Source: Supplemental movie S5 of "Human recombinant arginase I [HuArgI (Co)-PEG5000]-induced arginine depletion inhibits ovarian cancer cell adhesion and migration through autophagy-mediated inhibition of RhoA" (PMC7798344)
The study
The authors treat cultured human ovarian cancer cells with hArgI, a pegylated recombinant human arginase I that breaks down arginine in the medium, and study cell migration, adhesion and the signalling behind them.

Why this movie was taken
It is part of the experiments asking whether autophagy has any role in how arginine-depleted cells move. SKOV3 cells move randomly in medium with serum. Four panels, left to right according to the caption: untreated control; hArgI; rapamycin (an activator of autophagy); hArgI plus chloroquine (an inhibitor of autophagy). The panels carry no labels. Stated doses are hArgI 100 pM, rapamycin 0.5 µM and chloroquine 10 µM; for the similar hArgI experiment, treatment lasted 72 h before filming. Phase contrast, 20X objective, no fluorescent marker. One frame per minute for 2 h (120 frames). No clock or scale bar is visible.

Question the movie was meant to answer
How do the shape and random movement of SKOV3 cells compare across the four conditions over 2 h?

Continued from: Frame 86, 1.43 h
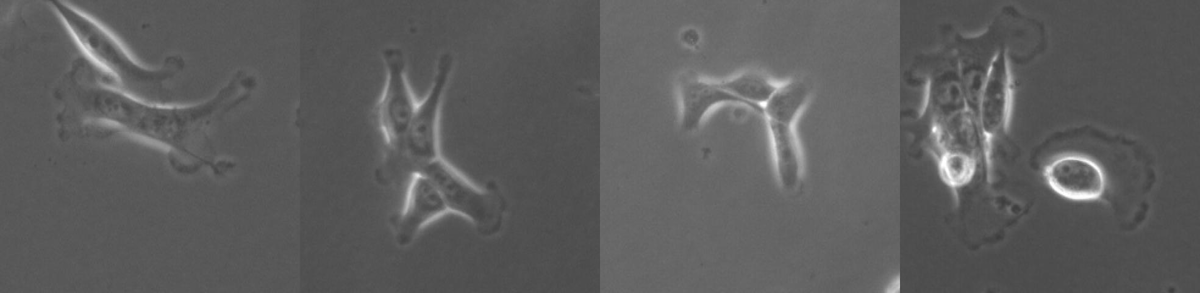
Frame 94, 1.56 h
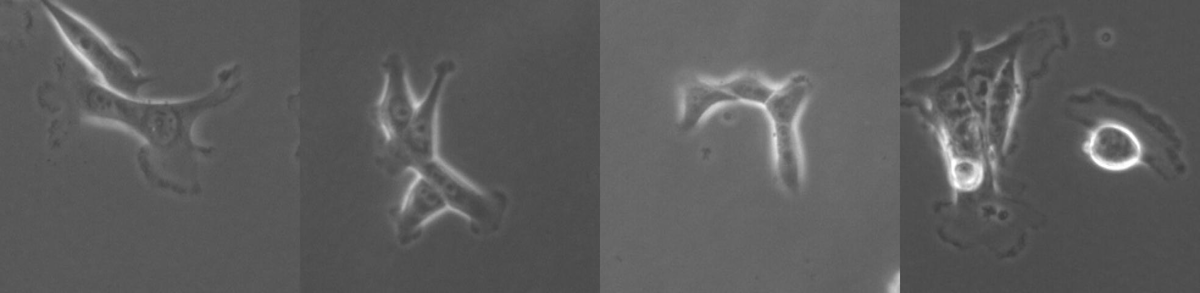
With hArgI plus chloroquine, the gliding cell converts its released rear into sustained travel. It first gives up the lower end of its crescent by about 1.48 h, then the flank beside the trailing knob, so the lamella narrows to one band along its upper, outer side. That band advances and the body follows steadily, covering about one body diameter in eight minutes and becoming rounder. Probably actin now drives a single front while myosin carries a weakly anchored body behind it. This is closer to keratocyte-like gliding than before, although the sheet is still reshaping. The neighbouring group spreads meanwhile, extending its top lamella outward and widening its lower one, while its nuclei shift by only about a quarter of a nuclear diameter.

In controls, the elongated cell loses its curled foot between about 1.51 and 1.55 h, probably as adhesions fail. The pair shortens its rear stalk while the lobe beside it grows into a broad fan, so the supposed rear is becoming protrusive.

The hArgI and rapamycin clusters only ruffle at their corners, without translocating.

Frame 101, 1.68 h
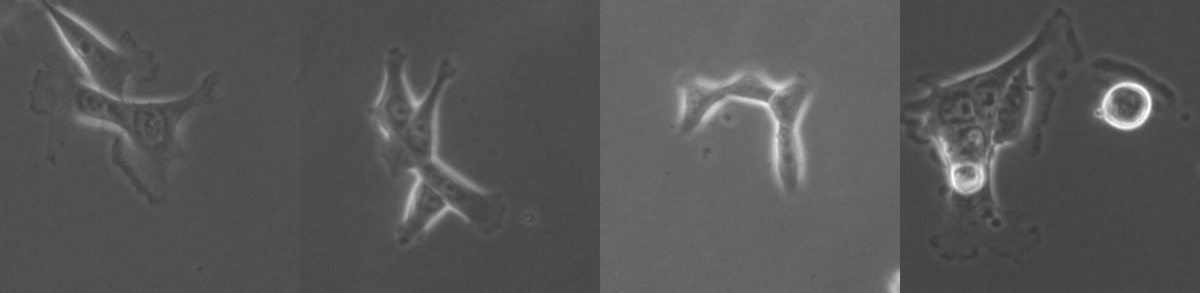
With hArgI plus chloroquine, the gliding cell keeps travelling behind a single front. Its lamella sheds the lower, outer flank, and by 1.65 h the body has lost the pointed attachment there and rounded into a near-perfect circle. It then moves steadily toward the remaining band, knob trailing, and slightly gains on it. Probably cortical tension rounds the weakly anchored body while adhesions under the lamella supply traction.

The neighbouring group re-anchors. Between 1.61 and 1.65 h it loses its upper spike, leaving one long, taut arc to its far corner, and the spindle's lower tail withdraws. The group's nuclei shift away from that lost spike by nearly half a nuclear diameter, as expected if tension is redistributed to the lower anchors. The spindle's bright border fades as a lamella spreads along that side, so the former tailed cell is probably flattening after its contraction.

In controls, the pair loses its rear stalk by about 1.60 h, probably through adhesion failure, and the adjacent fan narrows to a tapered lobe. The elongated cell re-expands a lamella beside the pair.

The hArgI cluster's lower cell narrows slightly while a neighbouring corner spreads; neither it nor the rapamycin cluster translocates.

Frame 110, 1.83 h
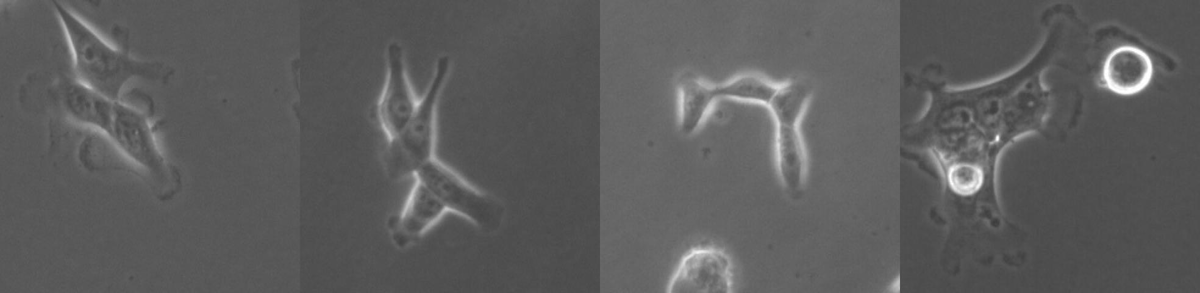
With hArgI plus chloroquine, the gliding cell keeps travelling behind its one lamella, and its body gains on it. Body and sheet advance in parallel until about 1.78 h, then the round body meets the inner margin, leaving a broad lobe toward the group and a thinner outer limb. Actin still renews the front, while the weakly attached body is probably pulled in by cortical tension. The lobe passes close to the group's upper corner without recoil, and that corner spreads a small foot. The group's upper arc bows deeper and a second smooth arc forms on its lower, outer side as the former spindle cell spreads outward, consistent with tension between new anchors.

In controls, the pair loses its far arm within two minutes, probably through adhesion failure, then narrows and lengthens toward its lower end. The elongated cell extends a lamella toward the vacated space.

The hArgI cells stay put. The rapamycin cluster thins one cell-cell bridge slightly without translocating; the large granular body appearing below it within a minute drifted in.

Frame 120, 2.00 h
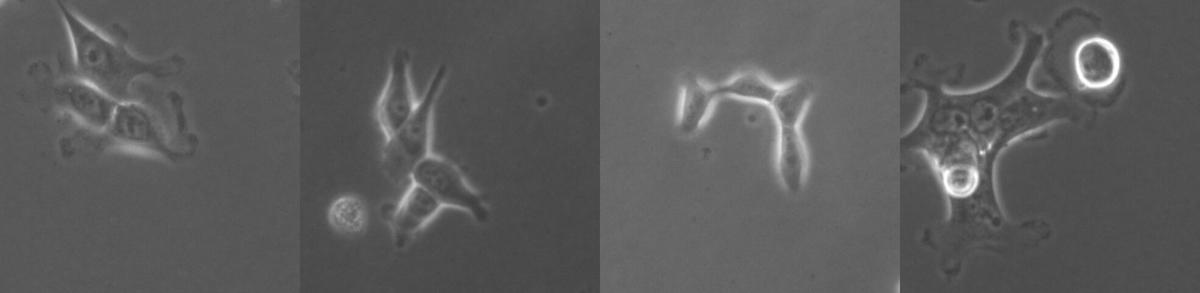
With hArgI plus chloroquine, the gliding cell turns toward the group by changing which lamella drives it. Its group-facing sheet broadens as the outer limb withdraws to a short tip. The body stretches into an oval between them, then loses that tip and compacts by 1.97 h, leaving fine threads, probably retraction fibres. A new lower, outer sheet follows, so the single front did not last. Beside it, the group's outer lamella narrows to a tapered arm between two smooth arcs. Contact inhibition is possible, but tension alone could do this, and the group's lower lamella still spreads.

In controls, the pair widens its outer fan, then shortens and rounds up above a new taut lower arc. The hArgI cluster sharpens one outer corner; neither it nor the rapamycin cluster travels.

Over 2 h, the tracked hArgI nuclei and rapamycin cell bodies end within about half a nuclear diameter of where they began, whereas control cells and the chloroquine group's nuclei end one to three diameters away. That fits a role for autophagy, but few cells are shown, chloroquine alone is absent, and rapamycin affects much else through mTORC1. The control and chloroquine panels also brighten and dim together frame by frame, unlike the other two, so they were probably recorded together, which weakens the comparison.

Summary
SKOV3 cells move by coupling actin-driven lamellae to adhesion turnover and, probably, myosin contraction. Control cells repeatedly changed polarity. The elongated cell released one end (0.25–0.35 h), touched the pair (about 0.6–0.7 h), snapped free (1.10–1.11 h) and met it again (about 1.26 h). The pair rotated, crawled toward that cell, lost its rear stalk (1.60 h) and ended beside it.

The hArgI and rapamycin clusters ruffled at their corners but did not travel. Both narrowed slowly in place: the rapamycin arm lost about a third of its width by 0.96 h and about two-thirds by 2.00 h, and an hArgI cleft opened by 1.41 h, probably because tension outlasted spreading.

With hArgI plus chloroquine, the group exchanged arcs and lamellae and also crawled, its nuclei moving more than two nuclear diameters by about 1.1 h, away from a tail tip that then gave way. A round-bodied cell glided about two body diameters by 0.45 h, made little net progress while fronts competed, and was fastest just after releasing its rear stalk (1.43 h). In this cell, protrusion alone did not give travel.

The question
Partly. Control cells are polarised, change shape and relocate (0.00, 0.97, 2.00 h). The hArgI and rapamycin cells stay in compact, arc-bounded clusters that narrow in place (same frames). The hArgI-plus-chloroquine cells form broader lamellae, and both the round cell and the group relocate, the group about as far as the controls. The pattern fits autophagy contributing to restricted movement, with chloroquine opposing it. In mouse fibroblasts, loss of autophagy genes speeds migration and raises RhoA activity through GEF-H1 (PMC5085165). It does not prove this: each condition has one small field, chloroquine alone is missing, autophagy is not visible, and rapamycin and chloroquine have other effects. In glioblastoma cells, arginine loss also impaired motility, possibly through reduced actin arginylation (PMC4282698). The control and chloroquine panels share the same brightness changes, so they were probably recorded together and apart from the other two; recording conditions, or even a shared dish, could explain their similarity.

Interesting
1. The hArgI and rapamycin clusters ruffle yet narrow in place. Reduced mTORC1 activity might uncouple protrusion from adhesion renewal, or imaging stress might cause shrinkage. The narrowing is clear; the cause is uncertain. Test with paxillin and myosin imaging, traction force measurements, autophagy-gene knockdown and reduced illumination.

2. The gliding chloroquine cell keeps a thick, round body while its lamella supplies apparent traction, and it travels fastest after losing its stalk. Autophagy-deficient fibroblasts shift toward amoeba-like migration through RhoA (PMC5085165), so weak body adhesion with a tense cortex is one possibility, although this cell keeps a broad lamella. I am confident of the sequence in this one cell, but not that chloroquine causes it. Test many cells with and without chloroquine, using RhoA biosensors, GEF-H1 knockdown and interference reflection microscopy of adhesion.

3. The elongated control cell's fan shrank to a tip at two contacts with the pair, yet the pair kept advancing and the two bodies drew steadily closer from 0.71 h. This may be local contact inhibition in one cell combined with cell-cell adhesion; confidence is low because it also repolarised without contact. Test with Rac biosensors, cadherin or Eph receptor blockade, and many scored collisions, including under hArgI.

